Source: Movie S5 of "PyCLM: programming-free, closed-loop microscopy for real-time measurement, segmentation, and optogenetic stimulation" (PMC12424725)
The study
The authors build software that runs a microscope, segments cells during imaging and sends patterned light back to them. They test it on cultured MCF10A human epithelial cells, including control of single-cell fluorescence.

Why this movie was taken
It characterises the cells used for the fluorescence-control test. Cells express a nuclear TagRFP marker at varying levels (called TagRFP-NLS in the legend, TagRFP-H2B in the text) and are put through cycles of darkness and whole-field 450 nm blue light. Left: nuclear fluorescence in greyscale. Right: the same image with the illuminated region overlaid in teal; the overlay is a drawn marker, not cell signal. The legend calls the signal infrared Hoechst dye, but the text describes measuring TagRFP, so the channel is unsure. 20X objective, spinning disk confocal; blue light was given every 30 s for 500 ms. Clock hh:mm, 00:00 to 00:39. Scale bar 100 µm.

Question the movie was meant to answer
Does nuclear fluorescence depend on whether the field is dark or under blue light, and if so, how?

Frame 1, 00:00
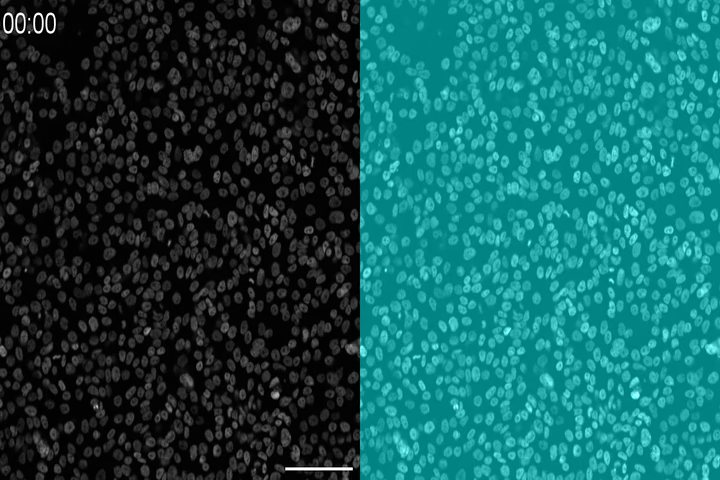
MCF10A cells, a non-tumorigenic human breast epithelial line, form a crowded, nearly continuous monolayer here, and only their nuclei are labelled. Most are smooth interphase ovals with dark spots that are probably nucleoli. That pattern suits a chromatin-bound label such as TagRFP-H2B or a DNA dye somewhat better than a freely diffusing TagRFP-NLS, but does not settle which one is imaged. A few compact, brighter nuclei may be mitotic or dying cells, or nuclei stacked out of the layer.

If the signal is TagRFP, its brightness depends on how much protein each cell holds and what fraction of the chromophores can fluoresce. In other work, a TagRFP derivative, rsTagRFP, switches reversibly between dim and bright states as its chromophore isomerises, with blue light driving it on. The experiment asks whether 450 nm light similarly shifts this nuclear signal. Over 39 minutes, new synthesis and chromophore maturation would be too slow to explain quick, field-wide swings, so these would point to photophysics; bleaching should only dim the cells.

The whole field is marked as illuminated already, so this is no dark baseline. Nuclei are modestly bright and vary from cell to cell, as unequal expression would produce; one frame cannot show any response.

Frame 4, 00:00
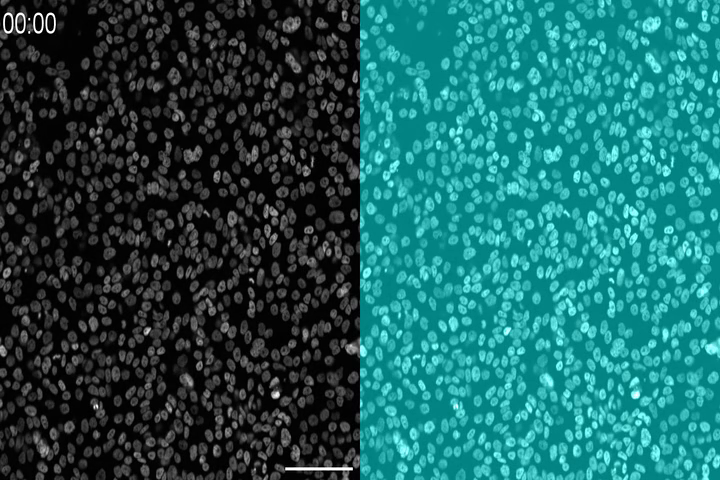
The nuclei have begun to brighten under blue light, within a single displayed minute. Nearly every cell gains signal at once while keeping its position, shape and nucleolar dark spots. Bright nuclei stay bright and dim ones dim, as expected if each cell's existing pool of label simply becomes more fluorescent by a similar factor.

Such a quick, shared rise is too fast for transcription, translation and chromophore maturation, and is the opposite of bleaching. If the label is TagRFP, 450 nm light is probably shifting part of its chromophore population from a dim to a bright state, perhaps by the isomerisation known from rsTagRFP. A plain DNA dye would not be expected to do this, so the rise mildly favours TagRFP. The evidence is still one step, without a dark period for comparison: a focus or excitation change could also brighten all cells together, although nuclear outlines look equally sharp in both frames.

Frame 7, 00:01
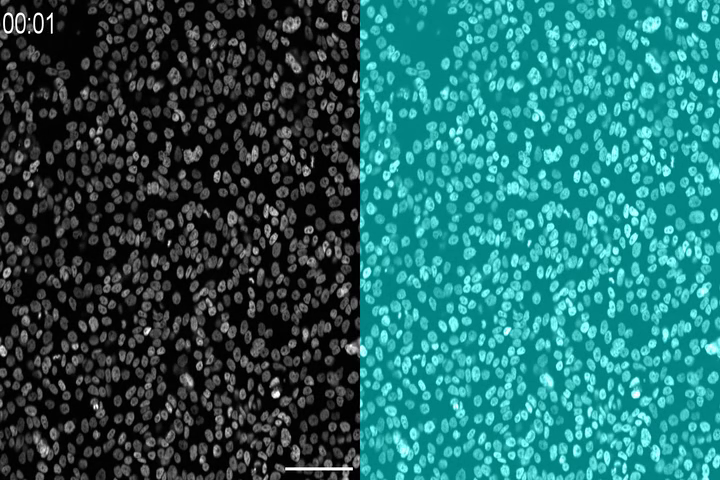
The nuclei keep gaining signal as the blue pulses continue. Between 00:00 and 00:01 almost every cell becomes modestly brighter again, while nuclear positions, outlines and nucleolar dark spots stay the same. Cells still rank much as they did before, so the label already in each nucleus is probably becoming more fluorescent, rather than some cells making more of it.

A second rise in the same direction makes a one-off jump in focus or excitation less likely, though a slow drift could still produce it. It also suggests that the first pulses did not saturate the response. If the label is TagRFP, each 500 ms pulse may convert only part of the dim chromophore pool, and relaxation over the next 30 s would not undo all of it, so bright molecules accumulate from pulse to pulse. Bleaching, if present, is outweighed. Only a dark period can show whether the gain reverses and depends on blue light.

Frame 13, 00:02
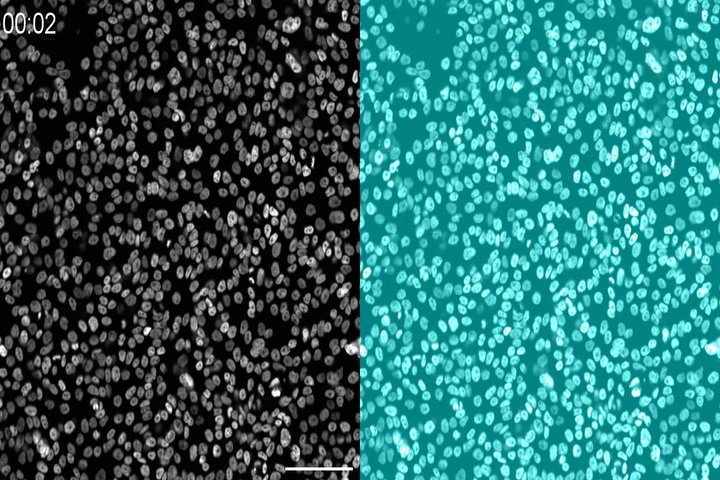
The nuclear label is still gaining brightness under the blue pulses, with no plateau by 00:02, but each 30 s step is already a little smaller than the one before. Most interphase nuclei are visibly brighter than at 00:01, dim and bright cells alike; two pulse intervals together add about a quarter to the typical nucleus, against about two fifths in the very first one. The cells barely move, and their nuclear outlines and nucleolar dark spots are unchanged, so chromatin reorganisation or movement of label into the nucleus is an unlikely cause.

If this is TagRFP, its bright chromophore state is probably still accumulating, with each pulse converting more molecules than relax or bleach before the next. The shrinking steps are what a finite dim pool would give as it is used up, although a sizeable part of it clearly remains. Because the gain is shared, cell-to-cell differences still mostly reflect how much label each nucleus holds, with light setting how much of it fluoresces. A gradual excitation drift could look similar, and reversal in darkness remains the missing test.

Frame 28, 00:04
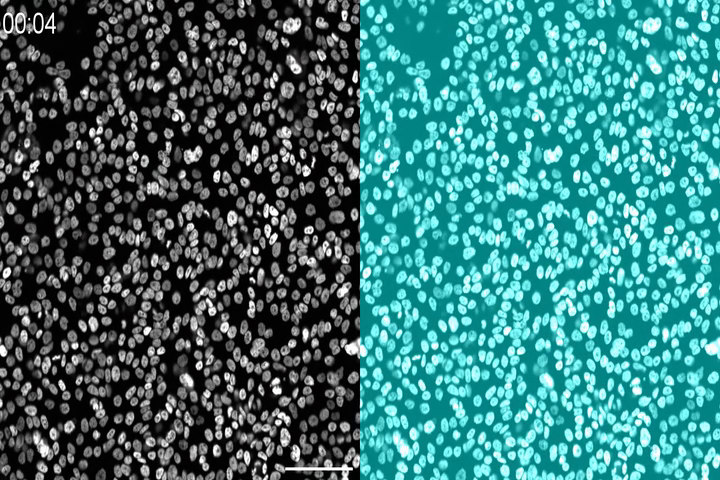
The nuclear label keeps getting more fluorescent under repeated blue light, but the response may be starting to level off. Nearly all nuclei are clearly brighter at 00:04 than at 00:02. Most of that gain had appeared by 00:03, and only smaller increases followed. If this is TagRFP, slowing is expected as the dim chromophore pool runs down and each pulse has fewer molecules left to convert, while relaxation and bleaching remove more from the growing bright pool. The brightest nuclei are near the display's white limit, however, which could hide further gain in those cells, so a plateau is not established.

Dim nuclei also brighten without catching up with their bright neighbours, so label content probably still sets the differences between cells. Nuclei keep their places and nucleolar dark spots, with no visible sign of acute damage from the light. Without a dark phase, dependence on blue light remains untested.

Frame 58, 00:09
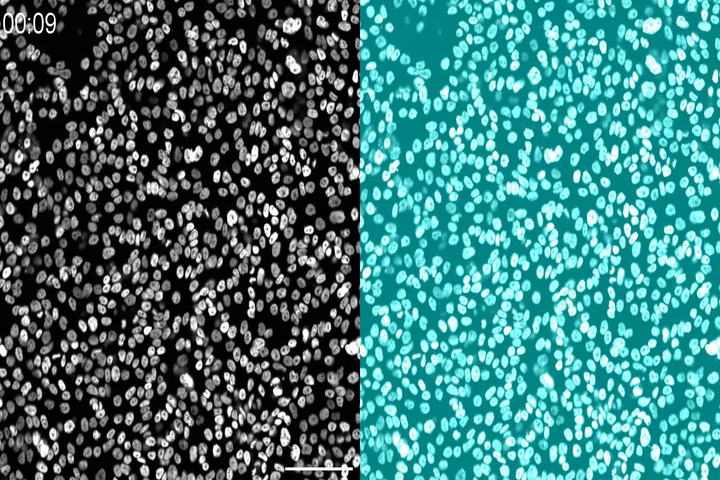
The nuclear label is approaching a steady bright level under continued blue pulses. Five more minutes add only a modest gain, less than the two minutes before 00:04, and from about 00:07 to 00:09 the nuclei hardly change. Mid-grey and dim nuclei, well below the display's white limit, slow in the same way, so the levelling seen earlier is not just clipping of the brightest cells.

If this is TagRFP, most chromophores that blue light can convert have probably switched to the bright state, and each pulse now roughly replaces what relaxes or bleaches before the next. A saturating rise over several minutes fits a finite pool of label better than a steady drift in excitation, although a lamp or focus that settles could look alike. Whether the signal falls in darkness is still untested.

One cell divides meanwhile: its bar-like metaphase plate opens at about 00:07 and has become two separate, parallel chromatid sets by 00:09. The spindle has probably pulled the sister chromatids apart, so the pulses have not stopped this cell from entering anaphase. The label stays on both sets, which favours chromatin-bound TagRFP-H2B or a DNA dye over free TagRFP-NLS.

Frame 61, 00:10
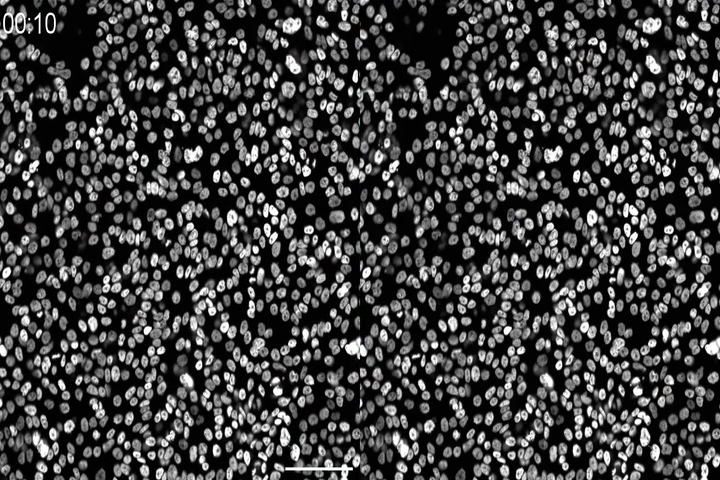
The cells have just entered their first dark period, and the nuclear label is still close to its blue-light level. The illumination marker is gone at 00:10, yet bright and dim nuclei alike look much as they did at 00:09, with no clear field-wide drop and with positions and nucleolar dark spots unchanged.

The label therefore does not lose its extra fluorescence at once when the pulses stop. This argues against blue light adding to the signal only while it is on, for example by leaking into the image. If this is TagRFP, the chromophores in the bright state probably outlast the 30 s between pulses, as build-up from pulse to pulse requires. Slow thermal relaxation, or switching off by the imaging light itself, could still return them to the dim state over minutes. The test of reversal has now begun: a shared decline would support switching, whereas a lasting high level would suggest a stable conversion or an unrelated drift.

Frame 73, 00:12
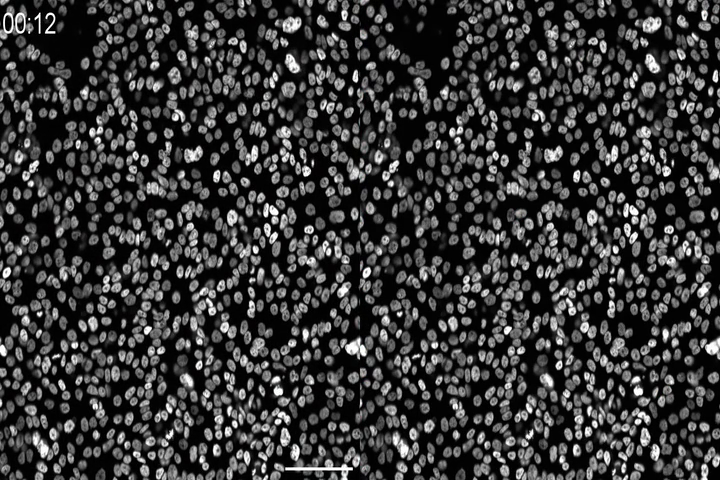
The nuclear label is losing fluorescence in the dark, so the level reached under blue light does not hold once the pulses stop. Between 00:10 and 00:12 nearly every nucleus dims in small successive steps, bright and dim cells together. Nuclear positions, outlines and nucleolar dark spots do not change, so the cells have not left focus and protein loss is an unlikely cause at this speed.

A turn from plateau to decline soon after the pulses stop makes a lamp or focus drift much less likely. If this is TagRFP, bright chromophores are probably returning to the dim state with nothing to replenish them. In rsTagRFP the yellow light that excites fluorescence also switches it off [PMC9223536], so the imaging light may drive this decline, alone or with thermal relaxation. Irreversible bleaching by imaging light could also dim all cells once recovery stops; only renewed brightening under blue light would show that the label is still intact.

A second cell's metaphase plate broadens and begins to split at about 00:11, probably the onset of anaphase.

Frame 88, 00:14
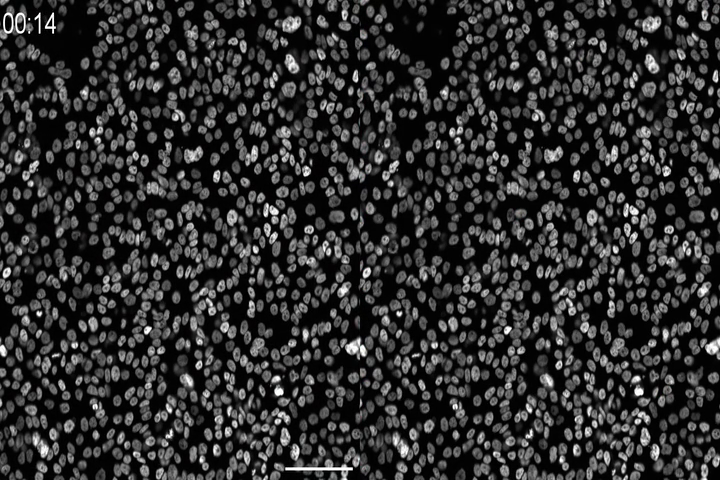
The nuclear label keeps losing fluorescence in the dark. Between 00:12 and 00:14 bright and dim nuclei fade together in small, steady steps, with no clear floor yet, while keeping their rank, positions and nucleolar dark spots. If this is TagRFP, the bright chromophore pool is probably draining without blue pulses to refill it, through thermal relaxation, switching-off by the imaging light, or both. The drop over minutes fits a bright state that outlives the 30 s between pulses, so pulses could add up earlier. Bleaching remains possible until blue light restores the signal.

Mitosis continues in a few cells. One holds a compact, bar-like bright body, probably a metaphase plate seen edge-on; in another the condensed chromatin is still irregular, probably prometaphase. In the cell whose plate began to split at about 00:11, the two chromatid sets have moved apart. Label concentrated on condensed chromatin favours a chromatin-bound marker, H2B or DNA dye, over free TagRFP-NLS, which normally disperses at mitosis.

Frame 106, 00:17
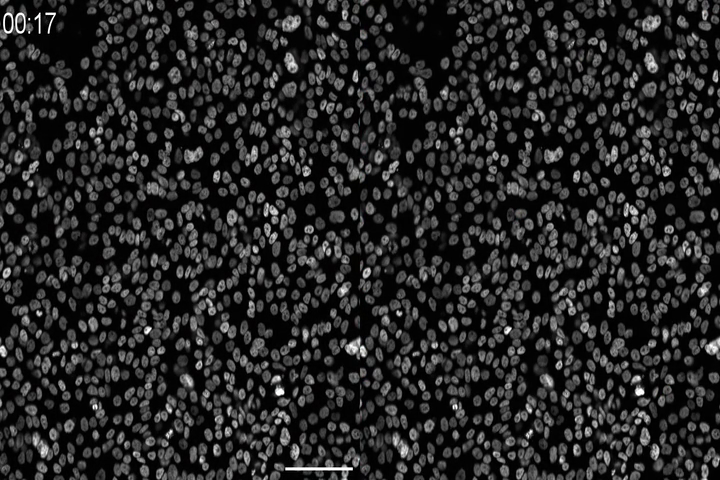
The nuclear label goes on losing fluorescence in the dark, now about seven minutes after the pulses stopped. Between 00:14 and 00:17 bright and dim nuclei dim together, gradually and with no clear floor, and almost all keep their rank, outlines and nucleolar dark spots. Light history, rather than changing label content, therefore still best explains the fall.

The decay is also slower than the rise, most of which was over about four minutes into illumination. If this is TagRFP, that asymmetry fits two-state switching: under blue light, forward conversion and return to the dim state together set how fast the balance is reached, whereas in the dark only the slower return (thermal, imaging-driven or both) remains. Gradual bleaching by the imaging light would also dim every nucleus, so recovery under renewed blue light is still the deciding test. The monolayer shows no widespread nuclear shrinkage or cell loss that would explain the fading.

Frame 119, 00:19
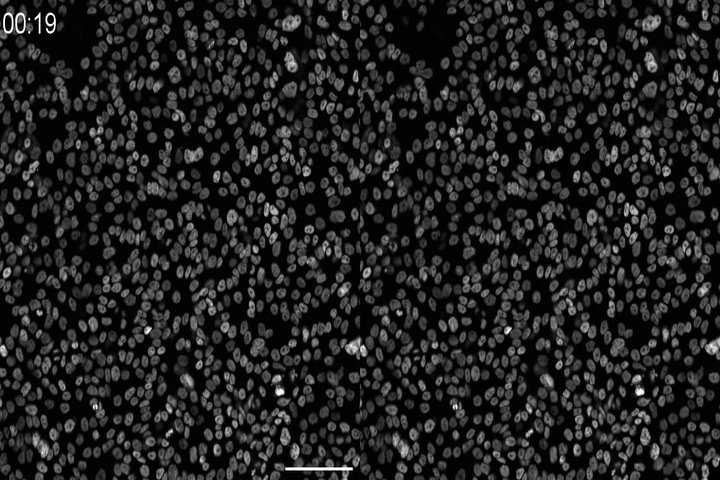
The nuclear label continues to fade slowly in the dark, about nine minutes after the pulses stopped. Between 00:17 and 00:19 almost every nucleus loses a little more brightness in small steps, with no sudden drop and no clear floor; the typical nucleus is now at about half its plateau brightness. Bright and dim cells keep their rank, and nucleolar dark spots stay sharp, so defocus or loss of label from particular cells is unlikely.

If this is TagRFP, the remaining bright chromophores are probably still returning to the dim state. The earlier plateau is useful here: assuming imaging was the same in both phases, permanent bleaching fast enough to cause this fall should also have eroded the signal from 00:07 to 00:09, yet the nuclei held steady. That favours reversible switching, although blue light could have been converting fresh dim molecules fast enough to mask bleaching. Renewed blue light remains the direct test.

A third cell enters anaphase: its long-standing metaphase plate splits at about 00:18, and the two labelled chromatid sets are clearly apart by 00:19.

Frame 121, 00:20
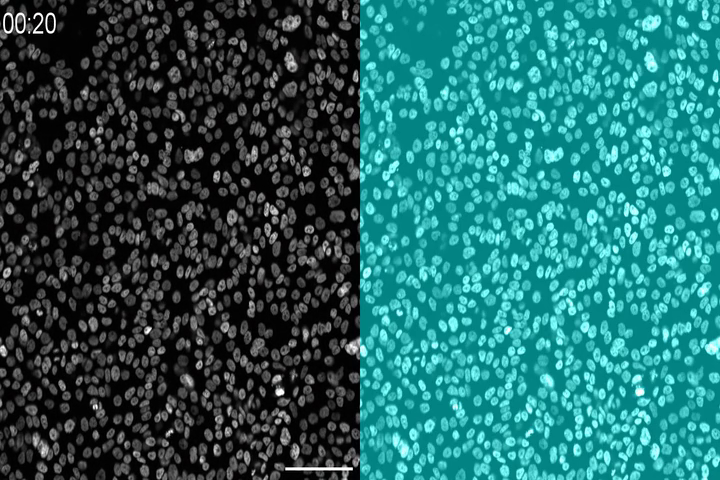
The cells have just entered a second blue-light period, and their nuclear label has already stopped fading and begun to recover. In the greyscale image at 00:20, bright and dim nuclei alike are slightly brighter than at 00:19, by about 8%, while positions, outlines and nucleolar dark spots stay the same. The step is subtle to the eye, but every measured nucleus rises where the previous step had still been a 3% loss. The much brighter look under the illumination marker is only the overlay being added.

The gain is small beside the roughly twofold loss in the dark, and it scales with each nucleus's own brightness, so blue light simply leaking into the image is an unlikely cause. If this is TagRFP, the first pulse has probably converted only a few of the dim chromophores. The faded nuclei at 00:19 provide the dark-adapted baseline missing at the start. A continuing shared rise over the next few minutes would show that much of the label survived the dark period in a switchable state; renewed fading would favour bleaching.

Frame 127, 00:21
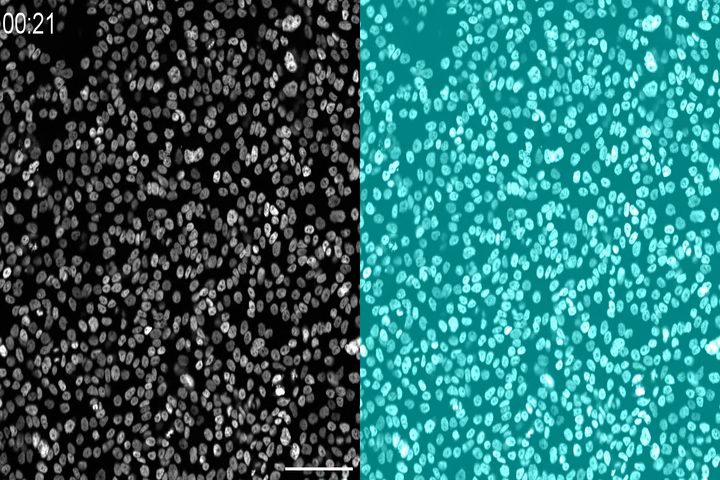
The nuclear label is regaining fluorescence under renewed blue light, so at least part of the fading in the dark was reversible and not permanent bleaching. Between 00:20 and 00:21 bright and dim nuclei brighten together by about a quarter, with the first 30 s step the larger, while keeping their rank, positions and nucleolar dark spots. About a minute is too short for new protein to be made and mature, so much of the label must have survived the dark period in a dim but recoverable form.

The signal has now risen, fallen and risen again in step with the light, which makes lamp or focus drift an unlikely cause. If this is TagRFP, blue pulses are probably returning dim chromophores to the bright state, as in rsTagRFP. A small, compact star-shaped body, probably condensed mitotic chromatin, brightens too, suggesting that the response belongs to the label whatever the cell-cycle stage. Only a return to the earlier plateau would rule out substantial bleaching.

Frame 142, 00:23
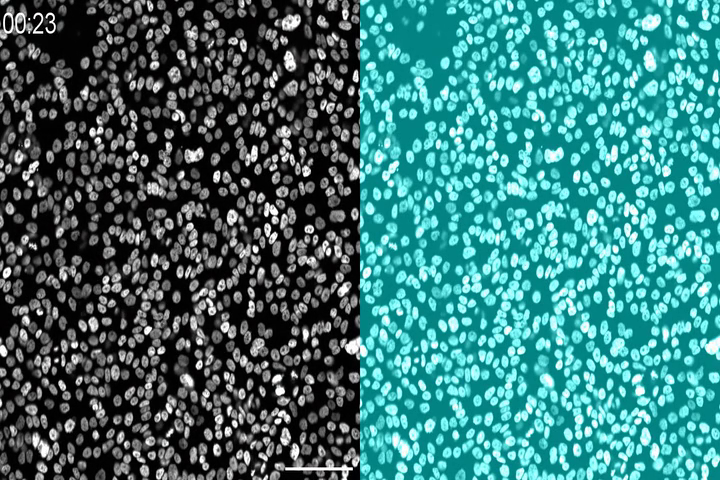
The nuclear label is recovering strongly under blue light, and most of its brightening has come within about three minutes of the pulses restarting. From 00:21 to 00:23 the nuclei gain brightness in every 30 s step, each somewhat smaller than those before, but they are still climbing at 00:23. This resembles the first rise, which was also steepest at the start, and is again faster than the dark decay. If this is TagRFP, the chromophores that went dim are probably being reconverted with similar kinetics, so one round of switching has not obviously impaired the label.

Dim nuclei brighten but stay dimmer than their bright neighbours. Light therefore seems to set the fluorescent fraction in each cell, while label content probably sets its range. A reversible, minutes-scale response like this would let software raise a cell's signal with light and lower it by withholding light. Whether the full earlier plateau returns, and so how much label was bleached, is not yet clear.

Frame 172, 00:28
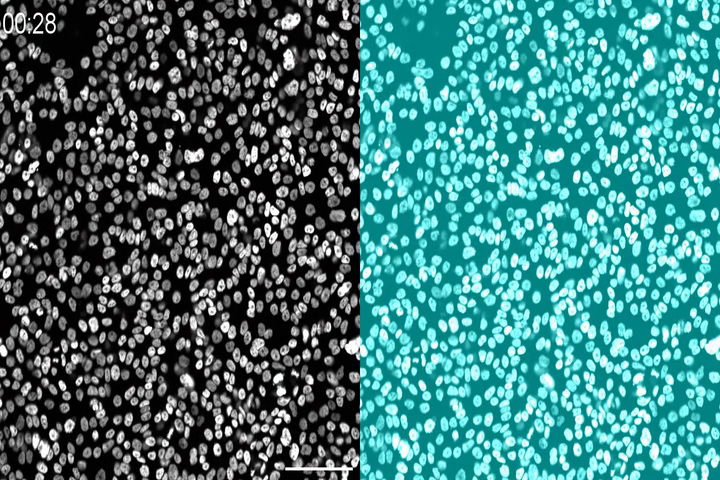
The nuclear label is settling at a second bright plateau under continued blue pulses. Bright and dim nuclei gain a little more between 00:23 and about 00:26, then barely change to 00:28, and mid-grey nuclei level off too, so this is not just clipping at the display's white limit. The first illumination followed the same course: most of the rise in a few minutes, then a slow approach to a steady level.

If this is TagRFP, conversion to the bright state is probably again balanced by relaxation, imaging-driven switching-off and any bleaching. A repeated plateau supports a finite, reusable chromophore pool, though only measured intensities could show whether its height fully matches the first and exclude modest bleaching. For control, this balance sets a ceiling: more pulses at this dose add little, and each cell's maximum probably still depends on its label content.

A bar-like mitotic chromatin plate persists without visibly separating, and the monolayer shows no obvious damage.

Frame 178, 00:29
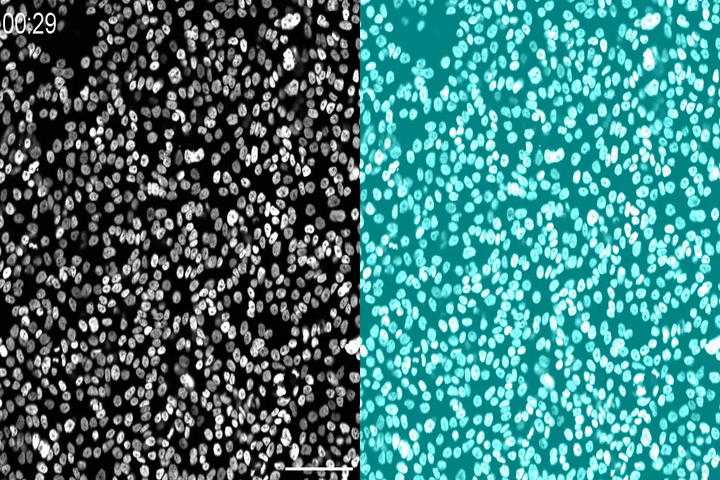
The nuclear label is holding at its second bright plateau under continued blue pulses. Between 00:28 and 00:29 neither bright nor mid-grey nuclei brighten or fade noticeably, and they keep their rank, positions and nucleolar dark spots. If this is TagRFP, each pulse is probably replacing about as many bright chromophores as are lost in the next 30 s, so the unchanged image likely hides ongoing turnover between states.

The steady level also means that any net bleaching is too slow to see over a minute, although blue light could still mask some loss by converting remaining dim molecules. Nine minutes of renewed pulses have caused no obvious nuclear shrinkage or cell loss. Another dark period would now test whether the cells' label can be switched down a second time, and at a similar pace.

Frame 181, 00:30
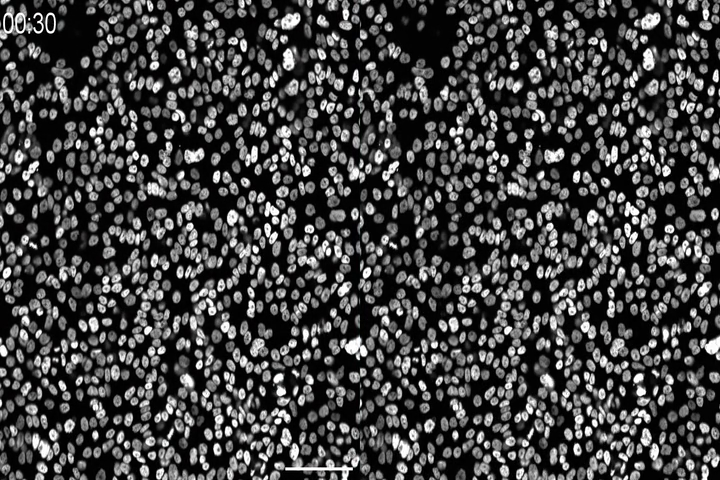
The cells have entered a second dark period, and their nuclear label still holds nearly all the fluorescence it had at the blue-light plateau. In the greyscale image, bright and mid-grey nuclei at 00:30 look much as they did at 00:29, with the same rank, positions and nucleolar dark spots. The apparent loss of brightness beside it is only the illumination overlay being removed.

The first dark period also began without a sudden drop, so the label again seems to keep a memory of past light that outlasts the pulses. If this is TagRFP, most bright chromophores have probably not yet had time to relax or be switched off by the imaging light. For control, this means that withholding light lowers a cell's signal only gradually. A second slow, shared decline would show that the label can be cycled repeatedly; one frame cannot yet show it.

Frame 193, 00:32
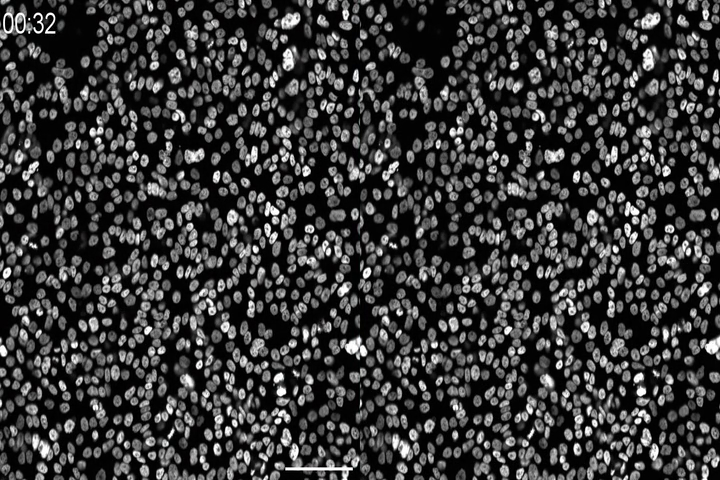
The nuclear label is losing fluorescence again within about two minutes of entering the second dark period, so the cells' signal can be switched down more than once. Between 00:30 and 00:32 bright and mid-grey nuclei dim together in small steps, most visibly from 00:31, while keeping their rank, positions and nucleolar dark spots. A few very bright compact bodies hardly change, probably because they are still at the display's white limit.

The first dark period began the same way: no sudden drop, then a gradual fall. Because blue light reversed that fall, the same process, rather than bleaching, most likely drives this one too. If this is TagRFP, bright chromophores are probably returning to the dim state now that the pulses no longer replenish them. The frames cannot say whether thermal relaxation or the imaging light causes this; separating them would require darkness with less frequent imaging.

